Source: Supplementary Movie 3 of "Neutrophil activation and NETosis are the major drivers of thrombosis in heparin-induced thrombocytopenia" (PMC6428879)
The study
HIT is an immune reaction to heparin, mediated by IgG antibodies against heparin/platelet factor 4 complexes. The authors ask how blood cells respond to these immune complexes, using patient samples, mice and human blood perfused through microchannels.

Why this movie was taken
It is part of the ex vivo reconstitution of HIT. Fresh human whole blood ("WB" in the printed label) was diluted, incubated at 37 °C with purified HIT patient IgG plus heparin (0.5 U/ml), stained, and perfused through a microchannel coated with von Willebrand factor at 67 dyne/cm² (1500 per s) and 37 °C, for up to 30 min. Green is Sytox green, a nucleic acid stain used here to report extracellular DNA. Other movies of the series show platelets and neutrophils. Single panel, fluorescence microscope. Frame interval, scale, flow direction and total real time are not given; the movie has no printed clock. A control is not shown in this file as far as the first and last frames show.

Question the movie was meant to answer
Does the DNA stain signal on the channel surface change during perfusion, and if so, where and in what form?

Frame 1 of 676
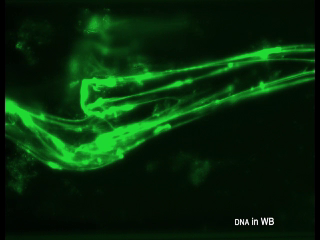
The system is human blood flowing over von Willebrand factor, a surface that captures platelets under high shear through GPIb. In HIT, IgG bound to heparin/PF4 engages FcγRIIA on platelets and neutrophils. In other work, activated platelets hold neutrophils through P-selectin, and stimulated neutrophils can decondense their chromatin and expel it as extracellular traps (NETs), DNA webs studded with histones and granule proteins. Sytox green does not enter intact cells, so it reports released DNA but also the nuclei of dead or leaky cells. The experiment asks whether HIT complexes make such DNA accumulate during flow.

DNA is already abundant at the start, so its initial release cannot be dated from this movie. It forms cables much longer than the compact knots along them, joined into bundles and running roughly parallel across much of the field, as expected for sticky polymers stretched by shear. A sharp bracket-shaped bend and a sagging, thickened bundle suggest that the strands are snagged on anchors, probably adherent cells or platelet aggregates, which are not labelled here. The knots may be leaky nuclei or condensed chromatin. Faint granular patches nearby could be cell aggregates carrying little DNA, and the hazier strands probably lie out of focus, above the surface. Neutrophil origin is likely, but DNA stain alone cannot prove it.

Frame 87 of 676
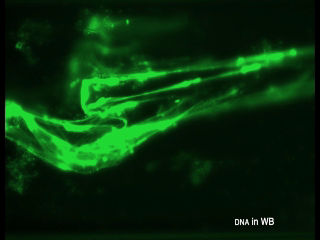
The DNA network is collecting more DNA-bearing material while it yields to the flow. A compact block appears abruptly on the middle strand beyond the bracket, and later a second knot joins the upper strand. A clump also appears inside the sagging bundle, whose gaps fill in. Such sudden additions favour capture of leaky cells or chromatin fragments from passing blood over slow local release, although no arrival is seen directly.

The bracket stays fixed while knots on its strands creep away from it, faster at first and then more slowly. This is what anchored, viscoelastic chromatin under drag would do. A bright speck leaving the granular aggregate creeps the same way, so flow probably runs from the bracket toward the strands' far ends.

The far part of the lower bundle blurs while surface-bound patches stay sharp, so it has probably lifted into the stream rather than lost DNA. Its greater width there partly reflects defocus. Platelets or histones may help hold the captured material, but neither is labelled.

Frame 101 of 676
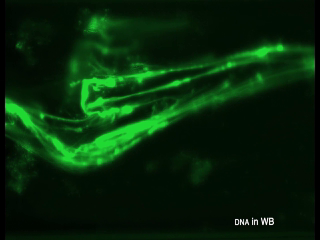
The DNA network does not visibly lose load here; the recording passes from a loaded state to a lighter one. The strands hold still at first, then every strand and knot differs within two frames while the bracket and granular patches keep their places, as at a join between separately recorded clips. The new clip lacks the middle strand's large distal block and the curved loop and thickened strand above the sagging bundle, and that bundle carries about a fifth less Sytox signal although the surface patches are nearly unchanged. Those structures were added since the first frame, and the net now looks more like its first-frame form than like the frame just before the join. This clip therefore probably shows an earlier stage, and neither shedding, elastic recoil nor DNase is needed to explain the difference.

Within the clip, the lower bundle lies close to the upper strands and meets a bright mass near their far ends, perhaps gathered chromatin. Knots again creep slowly away from the bracket, as expected of anchored strands under drag. The lower bundle's far part blurs while surface patches stay sharp, which supports movement out of focus rather than DNA loss.

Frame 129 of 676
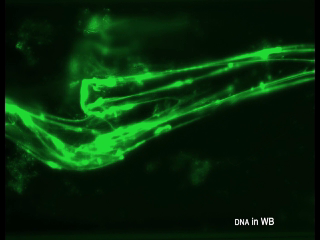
The DNA net is gathering and cross-connecting its strands while its anchors hold, and it ends almost exactly as it looked in the first frame. This stretch was therefore very probably recorded just before the movie's opening, so it shows the starting net being assembled. The sagging bundle gains roughly an eighth in Sytox signal while a surface patch stays constant, so DNA really accumulates there. A DNA-bearing clump appears on the bundle's outer, upstream side and stays. An elongated body shows briefly between the bracket and bundle, then is gone as the bundle's core fills in. This may be material caught in transit and absorbed, though strands compacting together could look similar.

Later, a thin filament spans from the bracket's lower corner toward the bundle, and a formerly short strand now reaches it. Such bridges probably share the drag load between attachments; a bracket-to-bundle filament is also present in the first frame.

Downstream, the lower bundle separates from the upper strands and sharpens into parallel cables, supporting the view that its haze was mostly defocus. The mass at their far ends has left view. A speck leaves the granular aggregate in the same downstream direction as the creeping knots, strengthening the inferred flow direction. Most rearrangement comes early, then the net nearly settles.

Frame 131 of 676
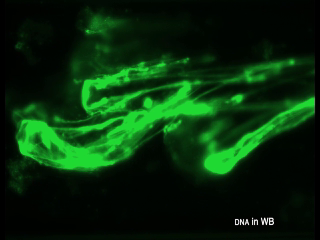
The DNA network now carries a large additional bundle in a different layout, but this change took place outside the continuous recording. The preceding clip ended in the state that opens the movie, so at least that whole opening stretch probably lies between these two frames in real time. The step therefore measures growth over an unknown interval, not a burst of capture, and slow local release is as possible as arrival from upstream.

The sagging bundle formerly ran upstream out of view. It now ends in a rounded, thickened loop beside the upstream granular patch, so it has probably slipped from its old hold and caught there. Downstream, a massive bundle lies near another granular patch, its blunt head facing upstream and its cables trailing away. This is the shape expected of chromatin snagged at one point and combed by flow, and those patches, perhaps platelet-rich aggregates, are plausible anchors.

The bracket and surface patches remain in the same places, which shows that this is the same site. The bracket's upper strands have lost their long, taut form and leave a shorter beaded fringe and fainter strands beyond; breakage, slackening or defocus could have done this unseen.

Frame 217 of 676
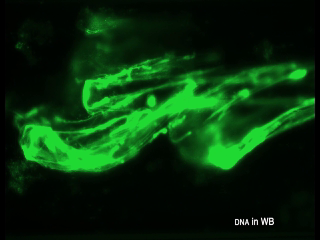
The DNA network is settling under flow while it catches material, and its newer attachments give more than the bracket does. After a quiet start, a smeared band of DNA shows for a moment alongside the tethered knot, and by the next sampled view a teardrop-shaped body hangs there, its thin tail pointing back toward the hazy strands above the massive bundle. Such a rapid stop suggests a passing clump, perhaps a leaky nucleus or compact chromatin, arrested on a DNA tether; a loose flap swinging out is also possible. The body then creeps downstream, mostly early, and drifts sideways toward the upper strands. A hooked filament and a small clump also appear beside the sagging bundle.

The bracket stays fixed, but the loop of the sagging bundle slides steadily downstream while the granular patch beside it does not move. That patch is therefore not a rigid hold; the loop may be slipping or stretching. The oval body beside the bracket's strands creeps the same way. The massive bundle keeps its blunt head until late, when it becomes lumpier and its gaps close behind the head, so chromatin is probably compacting and redistributing, although local capture or defocus could contribute.

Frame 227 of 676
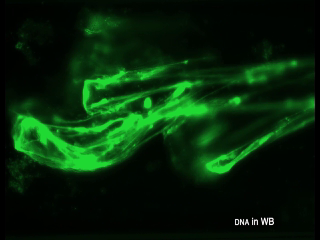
The DNA network is tightening under drag when the clip ends, and nothing shows it shedding its load. At first the massive bundle slips quickly downstream, its head swelling into a solid mass as internal gaps close, while the nearby knot's tail swings toward a hazy bridge to that head. This fits a loosened snag with chromatin compacting or collecting more material.

Recording then joins another clip. Here the bundle is a slender open hairpin with trailing cables, and the teardrop body, hooked filament and most of the bridge are absent. The sagging bundle's loop, which had been sliding steadily downstream, lies upstream of even the place where that slide began, while the bracket and surface patches are unmoved. The lighter bundle and this position both fit a stage recorded before the massive bundle had formed. Elastic recoil after detachment could produce a similar picture, but no clump is seen leaving and no strand is seen springing back.

The slide of the loop should therefore still be read as slow stretch or slipping, and this interval gives no evidence that the bulk DNA is loosely held.

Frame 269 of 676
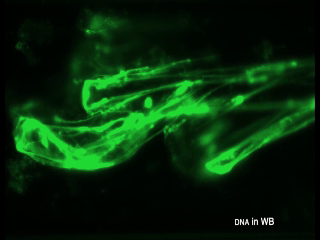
The DNA network is gradually loading its downstream bundle while its anchors hold. The hairpin keeps its head in place as its trailing cables broaden and the space between them partly fills, and a hazy bridge forms between that head and the diffuse body above it. Sytox signal in this downstream region rises by about a fifth over the clip, while the sagging bundle and surface patch end at the brightness they started with, so the gain is local. This fits a scaffold catching many small chromatin fragments, or loose fibres spreading into view, better than one large arrival. A brief brightening of everything, patches included, is only exposure, and softening of the cables means part of their width may be defocus.

The tethered knot creeps downstream and lengthens, and late on a strand runs from it toward the upper cables, as a new crosslink or a fibre pulled taut. The bracket does not move, but the sagging bundle's loop slides slightly downstream toward its place in frame 131.

The net as a whole also comes to resemble frame 131, with the knot, loop and hairpin head close to their places there. This clip was therefore probably recorded before that frame, and it shows the massive bundle growing for the first time, not rebuilding after a release.

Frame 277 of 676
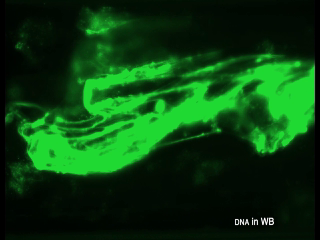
The DNA network appears with a bulky new mass in its downstream region, but how it got there was not recorded. A clip join falls between the last view and this one, and a stage with the massive bundle already slipping downstream (frame 225) probably came in between. The mass has a ragged, folded upstream edge. The hairpin's head is gone from its site, where only a faint granular patch remains, so the bundle probably slid on and was gathered into this mass. Capture from upstream or local NET release over the unrecorded time could both have added to it.

The overall brightening exaggerates the gain. The surface patches brighten by about half across the join and by nearly a fifth again within the clip, so the almost solid look of the sagging bundle and the thickened bracket arms comes largely from exposure and saturation. The new mass itself is real, because no DNA of that form was there before.

The sagging bundle's loop and the oval body beside it lie further downstream, continuing their earlier slide, while the bracket holds. Fine filaments now run upstream from the loop, one growing clearer during the clip, perhaps as tethers.

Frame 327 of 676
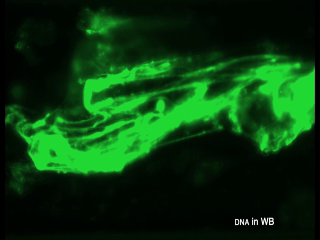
The DNA network is settling under its load, relaxing slowly rather than breaking. The downstream mass creeps a little further with the flow, faster at first, while its folds open and the strands joining it thin into separate cables. The bracket barely moves. This again fits anchored viscoelastic chromatin being drawn out until tension balances drag. The early loss of haze is partly an exposure change, because the surface patches dim in one short step and then stay constant.

Late on, an elongated clump appears suddenly below the lower bundle, at the upstream margin of the dark pocket, and stays while its neighbours barely move. It was probably caught from passing blood, perhaps a chromatin fragment or leaky cells; a flap of existing DNA swinging into focus is also possible. The pocket itself stays open.

At the upstream end, the filaments beyond the loop become a looped tangle, perhaps also through capture or slackening.

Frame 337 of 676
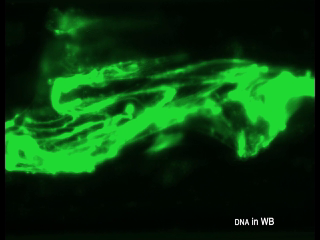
The DNA network starts to give way at its loaded end, and is next seen in a different balance. First the downstream mass swings sideways toward the upper strands and blurs, while the pocket's lowest tip moves downstream and a fine filament flanking the lower bundle is lost. The bracket and surface patches keep their places, so the net itself moved. A lost side attachment or a flow disturbance could cause this.

Recording then resumes with the view shifted, so the rest of that swing and its end were not recorded. In the new clip the strands are sharp again, and the clump that appeared at the pocket's margin no longer hangs separately. It may have folded into the bundle or been carried off. The shifted view shows the mass narrowing into a thick cable downstream; drag has probably gathered many strands into this load-bearing tail.

Last, a hazy, elongated body appears below the lower bundle within the continuous recording. It may be passing or newly caught DNA; one appearance cannot show retention.

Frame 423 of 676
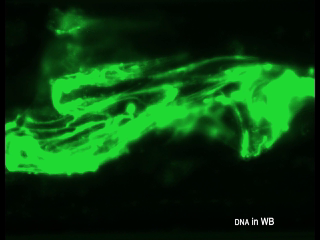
The DNA network catches the hazy body left unresolved last time, then slowly takes up strain until one junction rearranges. The body soon meets the underside of the lower bundle, slightly downstream, and spreads or splits into two soft clumps that stay there. This supports retention of passing DNA-bearing material, although a loose flap of the network folding back could look similar. The clumps' persistent blur suggests that they hang out of focus, probably above the surface.

Early on, the knot at the bundle's downstream end opens into a ring, and a filament from it to the pocket's lowest tip gradually sharpens, as if drawn taut. Late and quickly, the ring disappears, its material lies flattened toward the downstream mass, and a thicker, curved strand now joins that mass to the tip. A crosslink probably slipped or broke, shifting load to another strand; rotation through focus could contribute.

The bracket holds while the lower bundle and pocket tip creep slightly downstream, so yielding remains local.

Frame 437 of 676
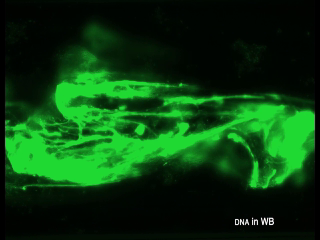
The DNA network holds still for the rest of the clip and is then seen pulled to one side, with a changed view and focus. The swing itself was not recorded. The bracket's place differs little, while displacement grows toward the downstream mass, so a moved view alone cannot explain the new layout. A lost side attachment or a change in local flow during the unrecorded time could.

In the new layout, the upper strands run straighter and the lower bundle is drawn into a tight cable. The curved strand running to the pocket's tip has a knobbed, apparently free upper end, so its junction with the bundle probably broke. Soft clumps still accompany the lower bundle, strengthening the case that they are held.

A thin filament now extends upstream beneath the sagging bundle to a bright point, perhaps a tether to the surface. The granular aggregate blurs and appears displaced, while another faint patch sharpens. The focus change contributes, but the aggregate may also have loosened, so I should not treat it as a fixed anchor.

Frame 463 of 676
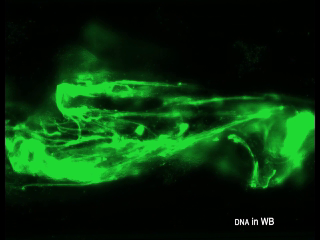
The DNA network bears its load without visible rearrangement. The bracket, cables, captured clumps and downstream mass keep their positions, without the creep seen after several earlier changes. Either tension matches drag, or flow has weakened.

The Sytox signal falls in two short steps, with steady brightness between them, while fine filaments stay in place and intact. Lower exposure or gain explains such steps better than photobleaching, which would be gradual, or than DNA loss or DNase digestion. Less saturation reveals that the sagging bundle and bracket consist of many roughly parallel or folded fibres, with a denser core in the bundle's loop, as expected of chromatin gathered and combed by flow.

The curved strand's knobbed end, which I called apparently free, keeps pointing upstream without being swept downstream. It is probably still held by a faint filament or the surface, unless flow is nearly stopped, so a broken junction is now less certain.

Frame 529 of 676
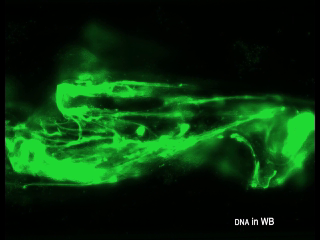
The DNA network stays near its force balance, yielding only slightly. The bracket does not move, but small knots on the strands drift a little downstream, most clearly a speck under the lower bundle's distal end and the tip of the curved strand. This small drift is in the inferred flow direction, so drag probably persists, making a nearly complete stop less likely. The curved strand nevertheless keeps pointing upstream, which strengthens the view that its tip is still held.

Midway through, a small knot becomes distinct on the underside of the sagging bundle, near where the thin upstream filament joins, and remains. It could be a captured chromatin fragment, but fibres bunching under tension or separating from the blurred bundle would look similar. Neighbouring fibres there also separate more clearly.

The soft clumps and downstream mass stay attached, and no large DNA-bearing body arrives or leaves. The scaffold therefore retains its load without detectable large-scale breakdown.

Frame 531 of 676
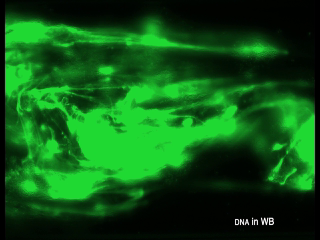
The DNA network is now seen with a much larger load and a different upstream anchorage, after an interval that was not recorded. A broad, nearly solid DNA sheet fills the middle of the net. A second massive bundle lies beyond the former upper strands, trailing a long tapered cable downstream, and new loops flank the opposite side. The whole field changes at the join, so this is not a two-frame arrival, and the image alone cannot separate capture from local NET release. A companion neutrophil movie, of what appears to be the same field, shows blurred neutrophils streaming into the upstream side while a downstream mass stays in place. Neutrophil-rich material arriving from upstream is therefore a likely contributor.

The bracket is no longer recognizable at its site, so it was torn loose, folded in or buried, and its long hold was probably conditional. Downstream, the pocket's tip lies further with the flow and the curved strand's knobbed end further still, as if its hold released. Fine, straight filaments fan between the sheet's ragged upstream edge and a hooked strand, probably tethers sharing the new drag. Saturation hides how much DNA the sheet holds.

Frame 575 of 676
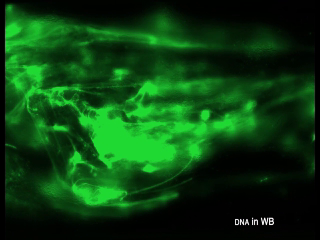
The DNA network is creeping downstream and stretching under its load, mostly without breaking. The hooked strand moves least, the rounded knot beyond the sheet moves nearly twice as far, and the downstream mass with its curved strand moves furthest, largely leaving view. This gradient shows extension of the net more than a shift of view. The creep slows toward the end, as expected of tethered viscoelastic chromatin approaching a force balance.

The fine filaments from the hooked strand lengthen but persist as the gap to the sheet widens, supporting their role as tethers. A clump between them is drawn into a pointed, branched shape. Late on, a rod-like body appears in that gap, perhaps caught DNA or an existing knot pulled out.

The sheet's solid area shrinks, opening into separate strands downstream, and the bundle beside it resolves into coiled loops with a long curved filament. The Sytox signal falls mainly in two short steps and even recovers slightly after the second, so exposure, focus and stretching explain this better than steady bleaching. No large detachment is seen, so DNA loss cannot be inferred from the dimming.

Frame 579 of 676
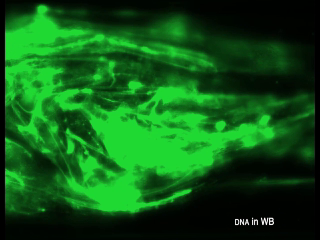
The DNA network is seen again in a new clip with the view moved, and then keeps its geometry. A thick mass with a rounded knob joins the upper bundle, and the hooked strand is now a branched, footed strand with new filaments beside it. The rounded knot, neighbouring clumps and hazy background patches are displaced by similar amounts, so the shifted view brought much of this in. The lower cable's tip and the upstream knob are displaced differently, so the net also deformed, or gained chromatin, in the unrecorded time. Fine tethers still span the gap, while the rod-like body there appears reoriented. The upper cable resolves into separate strands, probably through refocusing.

Within the new clip, the DNA signal then jumps and the sheet looks much larger, yet its outline, knots and cables stay put. Such stationary brightening, which also lifts the background haze, indicates higher exposure or gain rather than new NET release. The saturated areas I read earlier as very large loads may therefore overstate the DNA gained.

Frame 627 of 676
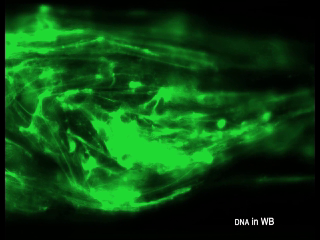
The DNA network holds its load in a near-stationary balance, with no visible capture, breakage or shedding. The branched strand, fine tethers, lower cable and dense knots all persist. Only the downstream knots drift slightly, mostly to one side, while upstream structures do not move, so the free end is probably still adjusting under drag.

The Sytox signal falls across the net in two quick steps, including in hazy background, and then holds or rises very slightly. Because thin filaments survive intact and the fall is stepped, lower exposure or gain explains it better than photobleaching, DNase digestion or DNA loss.

With less saturation, the sheet proves to be a compact core whose downstream part divides into many roughly parallel strands, as expected of chromatin combed by flow. This supports my caution that its solid area overstated the DNA load. The core stays saturated, so it is probably thick, tightly gathered chromatin. One rounded, sharply bounded knot could be a trapped leaky nucleus, but DNA stain alone cannot distinguish that from condensed chromatin.

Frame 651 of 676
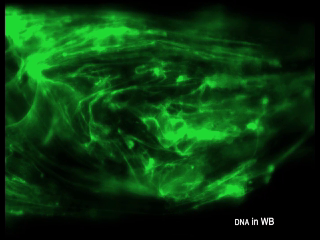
The DNA network is seen in a new balance after another join, then mostly holds it. Most of the apparent downstream displacement is a moved view, since the hazy background is displaced too, but the net also turned: its downstream knots lie closer to the upper cable while the branched strand lies further the other way. A changed flow or a slipped side attachment in the unrecorded time could cause this. Within the new clip, the hub and core stay put and only the free end shifts slightly near the end.

The new view reveals an upstream hub where many strands converge, fanning downstream and joining a curved strand on its upstream side. Such a shape suggests a point where tension is concentrated, perhaps chromatin gathered on a platelet or cell aggregate, but it lay outside the earlier view, so its formation cannot be dated.

Sytox signal starts much higher, then drops in steps everywhere at once while fine tethers persist. That indicates exposure changes, not DNA release or digestion. The dimmer image resolves the core into loops and folded fibres, and the lower mass into a thin, fan-like veil, so I overstated how much of the core was densely packed.

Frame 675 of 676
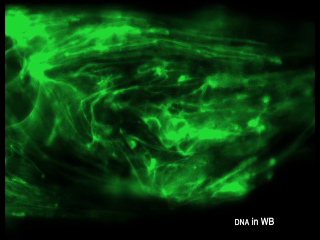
The DNA network mostly keeps its load to the end of the movie, with one small, late adjustment at its free end. The hub, fanning strands, core and fine tethers persist. Quickly, near the end, the lower bundle and its outer knot shift slightly toward the core while the hub stays nearly still, and a thin strand along the bundle's underside is lost from view. A small slip of a side attachment or a flow change could do this; defocus may hide that strand.

Sytox signal rises steeply across the net, then returns near its starting level, while outlines hold and folds reappear in the core. Exposure or gain changed, rather than DNA being released and then lost.

Overall, the movie supports DNA forming a cable network that accumulates material, stretches and yields locally under flow. It does not show the net shedding a large load and recapturing it, because the apparent losses fall at joins between clips that are probably out of order. It does not show which cells released the DNA, and without a control it cannot by itself establish that HIT complexes caused this.

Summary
In other work, HIT immune complexes activate platelets through FcγRIIA and drive neutrophils to release NETs [PMC12436214]. Here Sytox green shows extracellular DNA building up as a tethered net that stretches slowly under blood flow. Real time is unknown, so I give frames.

The movie is a series of clips, and the first four are probably out of order. Frame 129 runs on into frame 1 almost without change, and the slide of the sagging bundle's loop continues from 227 to 269, then 131 to 225. The likely sequence is 95–129, 1–93, 227–269, 131–225, then 271 to the end. In that order the net only gains: cables held at a bracket gather knots and bridges, a slender downstream hairpin fills and becomes a massive bundle, and that bundle slips downstream at 217–225. A bulky downstream mass is present from 271 and a broad sheet from 531, when the bracket is no longer recognizable. These large steps fall at joins, so their speed is unknown. Within clips the net mostly creeps, catches small bodies and yields locally. From 577 to 675, view and exposure changes dominate, and an upstream hub with fanning strands comes into view.

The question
Yes, the DNA signal changes. DNA accumulates on the existing cable network, especially its sagging bundle and downstream end, as knots, bundles, folded masses and a sheet linked by fine filaments. It does not coat the surface evenly. The firmest gains are those seen while surface patches keep nearly constant brightness: the sagging bundle gains about a quarter from 95 through 129 and on from 1 to 93, and the hairpin region about a fifth from 227 to 269. The mass and sheet (277, 531) are real structures, but saturation and higher exposure overstate them. The apparent losses at 101 and 227 are probably returns to earlier clips.

The movie answers this partly. DNA was abundant from the start. Companion movies of what appears to be the same field show neutrophils packed along the same masses, with platelets among them, and the DNase I movie opens on this final network and ends almost without signal. That supports DNA as the stained material and neutrophils as its likely source, but local release was not seen, and without a control dependence on HIT complexes cannot be judged.

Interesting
1. Knots and loops slide downstream for many frames while the bracket and patches stay still (1 to 87, 131 to 217, 531 to 575). Chromatin probably flows slowly under load; I am fairly confident of creep, but no recoil is seen, so stored elastic tension is untested. Stepping the shear rate up and down while tracking knots and flow with beads would test this. In other work PF4 and HIT antibodies protect NETs from nuclease [PMC12436214], so DNase with and without PF4 could show what bears the load.

2. Small bodies stop on the net within the recording (155 to 157, 337 to 361), and the companion neutrophil movie shows cells streaming in from upstream. HIT clots may therefore grow partly by trapping travelling NETs and neutrophils. I am moderately sure for small bodies, less for the large masses, which appear across joins. Perfusing separately labelled, preformed NETs over an existing net, with continuous timestamped imaging, would separate capture from local release.

3. Strands converge on a dense hub (651 to 675), and the bracket long resisted drag. Von Willebrand factor, which coats the channel and binds DNA in other work [PMC7367192], or platelet aggregates may anchor chromatin; this is a guess. Imaging platelets, von Willebrand factor, citrullinated histone and DNA together, then blocking GPIb, P-selectin or the DNA-binding site, would test it.

